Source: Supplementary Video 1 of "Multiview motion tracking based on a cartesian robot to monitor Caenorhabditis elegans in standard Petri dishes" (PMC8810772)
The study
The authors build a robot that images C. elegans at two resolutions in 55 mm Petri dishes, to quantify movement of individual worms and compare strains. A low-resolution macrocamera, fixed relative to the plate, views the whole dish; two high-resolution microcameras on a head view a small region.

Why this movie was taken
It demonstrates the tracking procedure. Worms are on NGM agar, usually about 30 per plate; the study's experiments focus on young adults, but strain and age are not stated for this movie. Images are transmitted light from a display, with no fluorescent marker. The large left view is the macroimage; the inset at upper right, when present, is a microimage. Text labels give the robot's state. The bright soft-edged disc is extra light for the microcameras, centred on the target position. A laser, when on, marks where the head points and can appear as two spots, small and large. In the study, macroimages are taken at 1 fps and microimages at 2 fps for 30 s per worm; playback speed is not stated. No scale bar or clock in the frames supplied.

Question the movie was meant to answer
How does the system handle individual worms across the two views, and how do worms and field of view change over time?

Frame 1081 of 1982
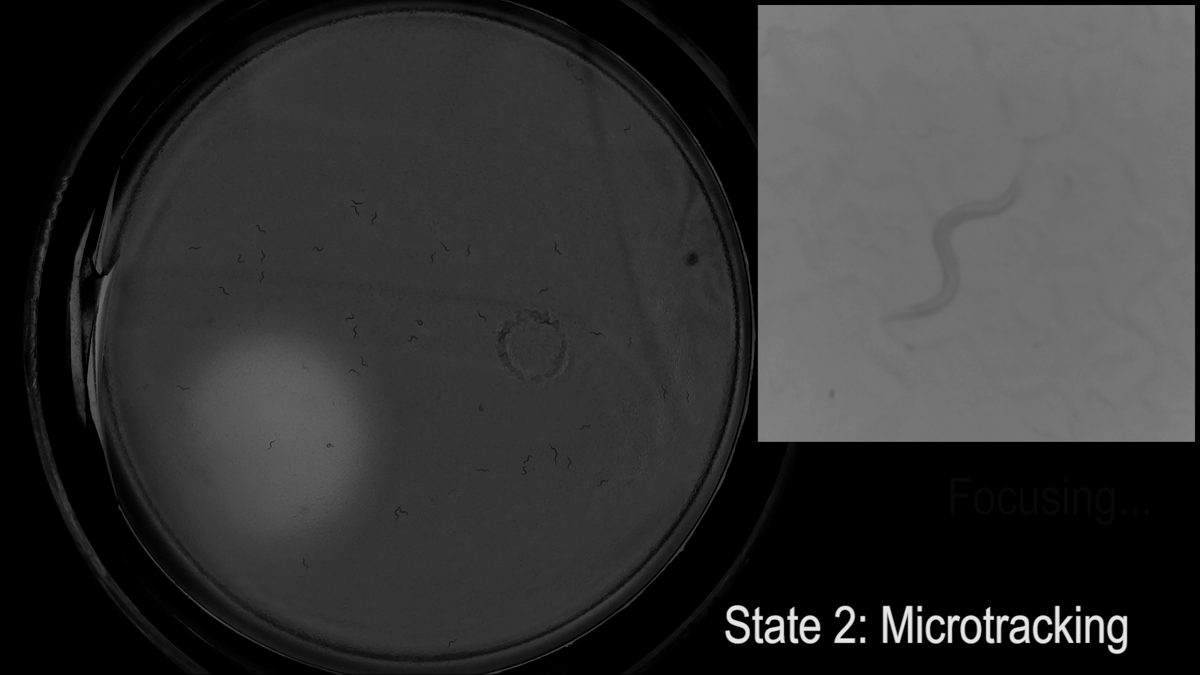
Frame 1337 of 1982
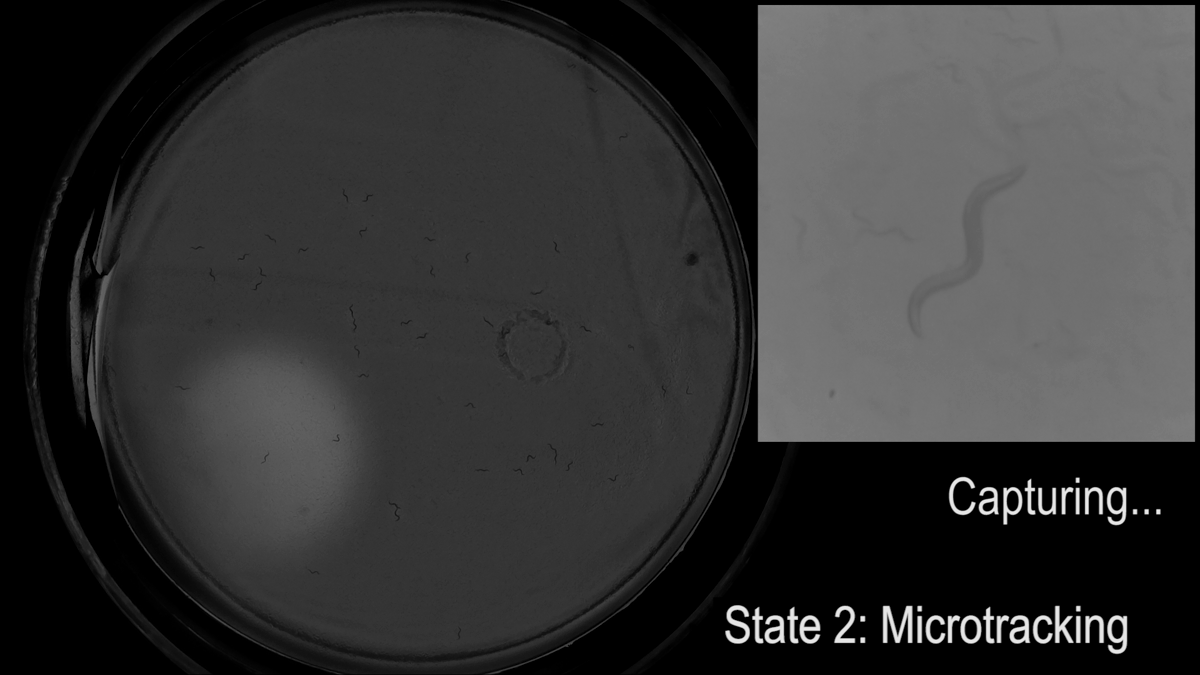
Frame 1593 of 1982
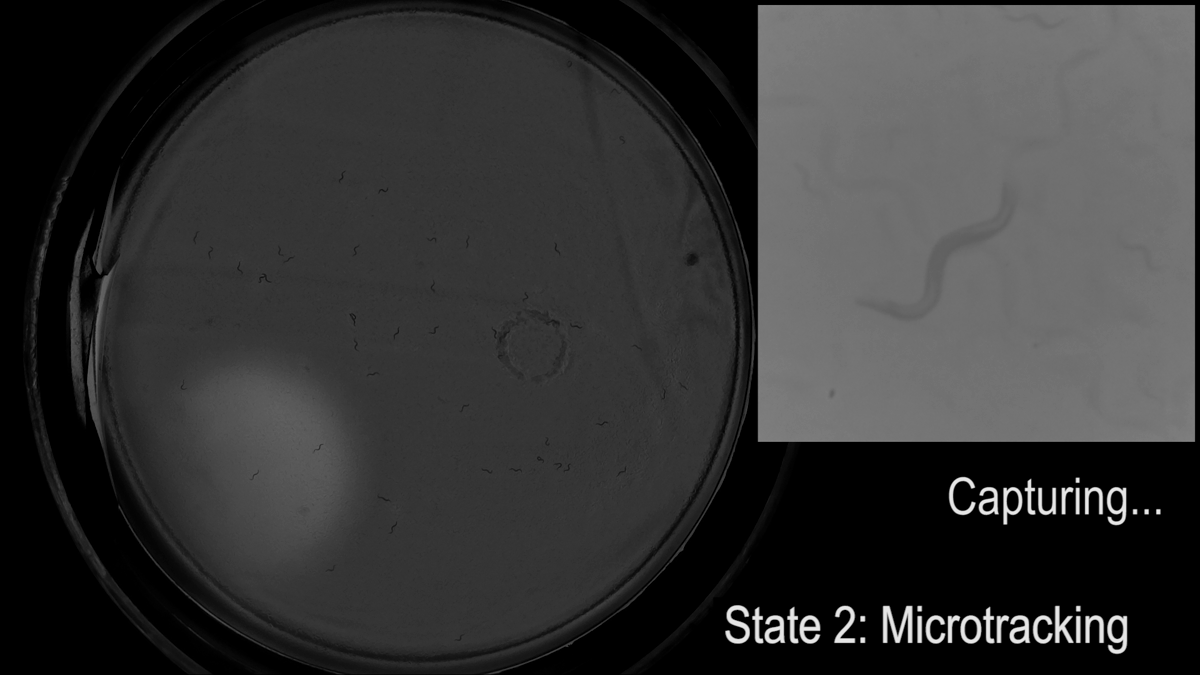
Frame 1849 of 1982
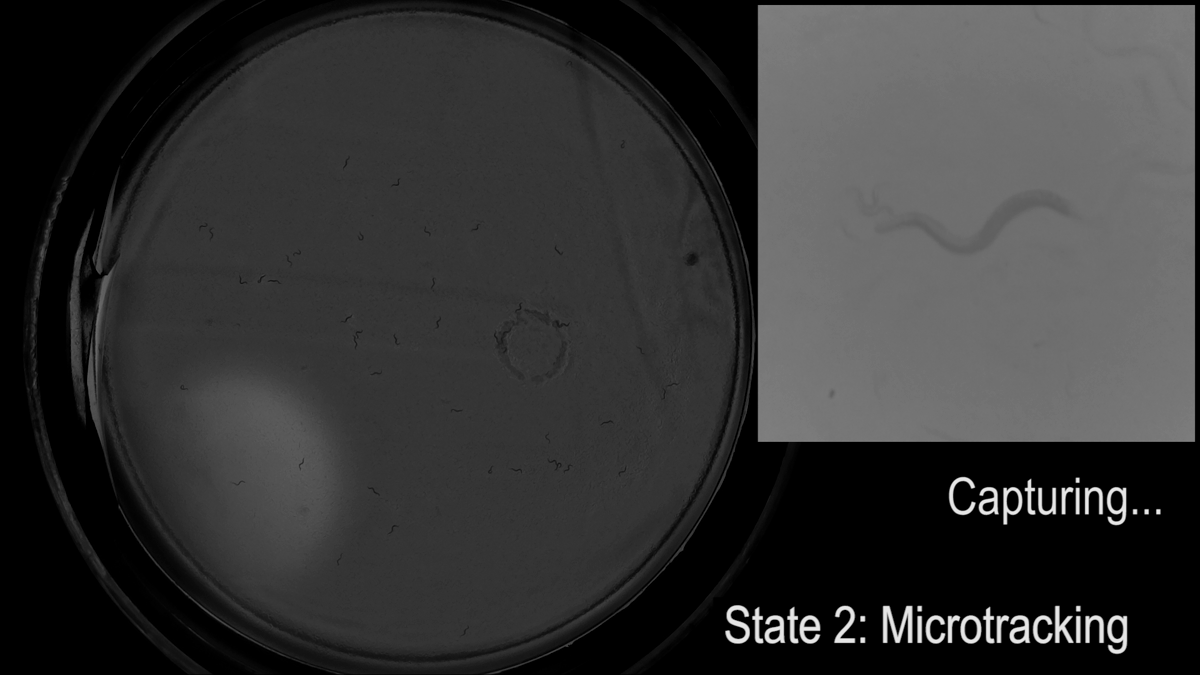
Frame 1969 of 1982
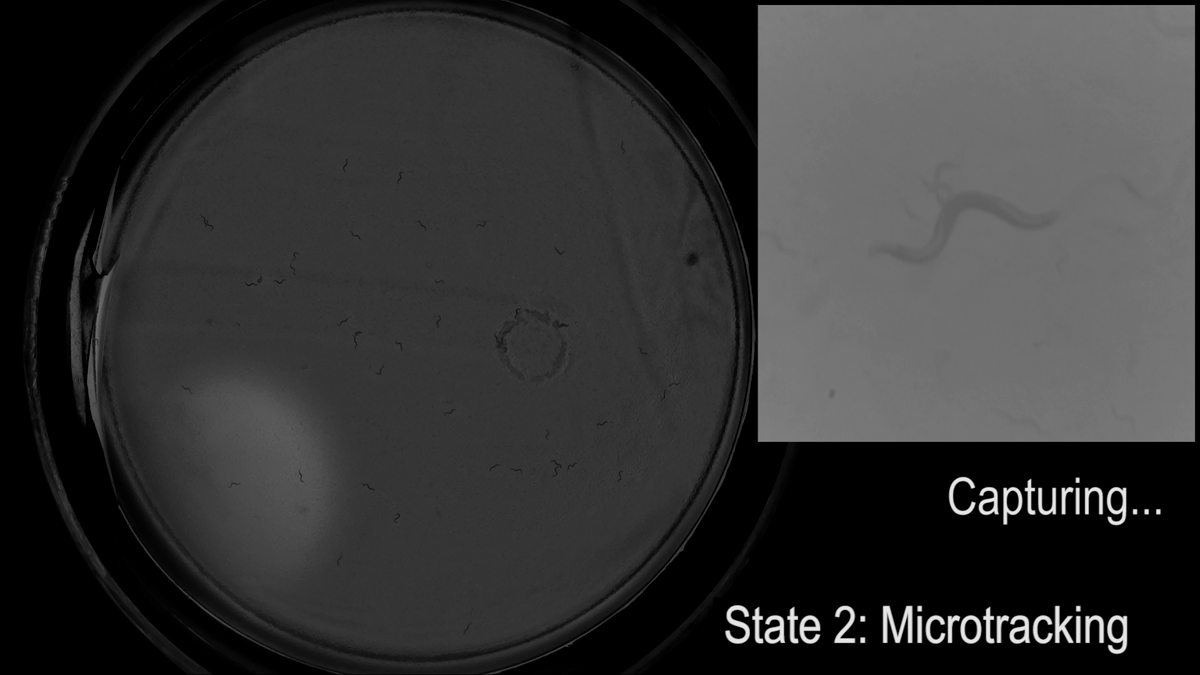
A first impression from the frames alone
Body wave stalls when the leading tip meets a surface tangle, then restarts with the tip moving first. Seen: the worm crawls steadily until its tip reaches the tangle (about 1800). It then holds almost the same bends, with 1849 and 1856 nearly identical. By 1912 the tip has bent sharply to one side, and by 1969 it has curled back while the body passes beside the tangle. This is the only clear stall in the close view, and it coincides with the only compact tangle the tip meets. Established: head neurons in C. elegans sense touch and chemicals and can slow movement or steer the head. Inference: the worm may be sampling texture, residue or a small animal. An unprompted pause is equally possible from one event.

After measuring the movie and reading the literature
Crawling worm halts once beside smaller worm
In one event, a steadily crawling nematode nearly stopped for about two and a half seconds as its head reached what looks like a live, smaller worm rather than marks in the agar, then bent its head aside and crawled past; whether the contact caused the stop is untested.

This rests on one worm and one event; nothing here tests what caused the stop. No second movie, mutant or repeat meeting exists.

For most of the close view the worm crawls forward without a break, laying its body along the path its head has made. It then nearly stops for about two and a half seconds and goes on. The stop is real. The movie holds each microimage for 12-16 frames, so comparing frames 1849 and 1856 compares an image with itself. But the pause spans five different images. With stage movement removed, forward slide falls from a median of 18 px per half-second to 6, 1, 6, 3 and 6, then returns to 16-22. None of the 48 earlier steps was below 8. The bending wave becomes stationary while the tip creeps on and bends to the other side; no reversal is seen.

The main correction concerns what the head met. In agar coordinates the tangle is not fixed. Its left end draws in by 36.5 px while an arm on the far side lengthens by 37 px, as expected of a thin body sliding along its own looped path, while a mark beside it stays put. I infer a small living nematode, probably a larva.

The pause begins in the first step after the tip abuts this animal. The same head passed four static features, three groups of tracks and one thin object, without a sustained stall. So the count is 1 of 1 against 0 of 4, which leans towards contact with a live neighbour but proves nothing. Several measurements go the other way. One pause placed at random would fall on the step after some encounter 9% of the time, and within one step of one 27% of the time. The two slowest earlier steps, 8 and 9 px, were at tracks, though steps at static features did not differ overall from clean agar. A 5 px step at 1953 had nothing visible ahead, and darkness ahead did not predict the next step. I put contact as the trigger at 55%, with a spontaneous pause the main rival. Touch, smell and mechanical hindrance cannot be separated.

The source text and figures opened do not mention the event; Figures 7 and 9 pool movement by strain. The biology is familiar: head-on touch usually causes reversal, side touch head withdrawal, texture slowing; a stop neuron halts worms with posture kept; worms slow among neighbours. What is left is a single anecdote of a known kind.

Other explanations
1. Spontaneous pause coinciding with the object (about 0.38). For: one event; 9-27% chance of coincidence with some encounter; a slow step at 1953 without an object; a stop neuron with intrinsic activity preceding slowing (PMC6736843); lowest displacement rank most frequent in every strain of the source. Against: no step below 8 px in the 48 before; onset in the first step after contact.
2. Response to fixed texture or residue, as first read (about 0.05). Against: the object crawls; 0 of 4 static features gave a multi-step stall. For: the two slowest pre-stall steps were at tracks.
3. Mechanical block or capillary sticking to the smaller worm: part of the contact explanation, not separable here.
4. Repeated frames (<0.02). Holds exist throughout, but the five images differ and the small object moves while the adult stalls.
5. Stage or registration error (<0.02). Movement was measured against the agar; correlation peaks stayed clear of runners-up.

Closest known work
Nearest: PMC4281349 (opened), review. Head-on collision usually gives reversal, touch to the side of the head gives head withdrawal by bending, lawn texture gives slowing. Same: head contact with slowing and a head bend. Differs: no reversal, and the object is another worm. Left as new: only that one worm paused without reversing at one small live worm.
PMC3145979 (opened): nose-touch circuit; an eyelash in the path scored for reversal or null. Same class of stimulus; different response and object.
PMC6736843 (opened): RIS stop neuron halts locomotion with posture kept. Same: posture-holding stop. Differs: optogenetic or intrinsic, no contact.
PMC6522220 (opened): worms, N2 included, slow at high neighbour density, and speed can change before cluster entry. Differs: groups, not one worm meeting one smaller worm.
PMC12620053 (opened): aggregation scored by contact; no pause at an encounter in the passages returned.
PMC5579267 (word search in full text; abstract): larval signals raise adult food leaving; no match for contact, touch, collision or pause.
PMC8402443 (abstract only): tracking through body contact, not a behavioural response.

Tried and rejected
Held-frame artefact: images are held, but the stall spans five distinct ones. Stage motion: removed by registration. Fixed-mark reading: rejected by the path measurement. Null results: darkness ahead against next step; steps at static features against clean agar. Unfavourable: timing coincidence 9-27% once all encounters are allowed; slow steps at 1129, 1473 and 1953. One script failed on a syntax error. Searches for pauses in worm-worm or adult-larva collisions found no direct match, in titles and abstracts only.

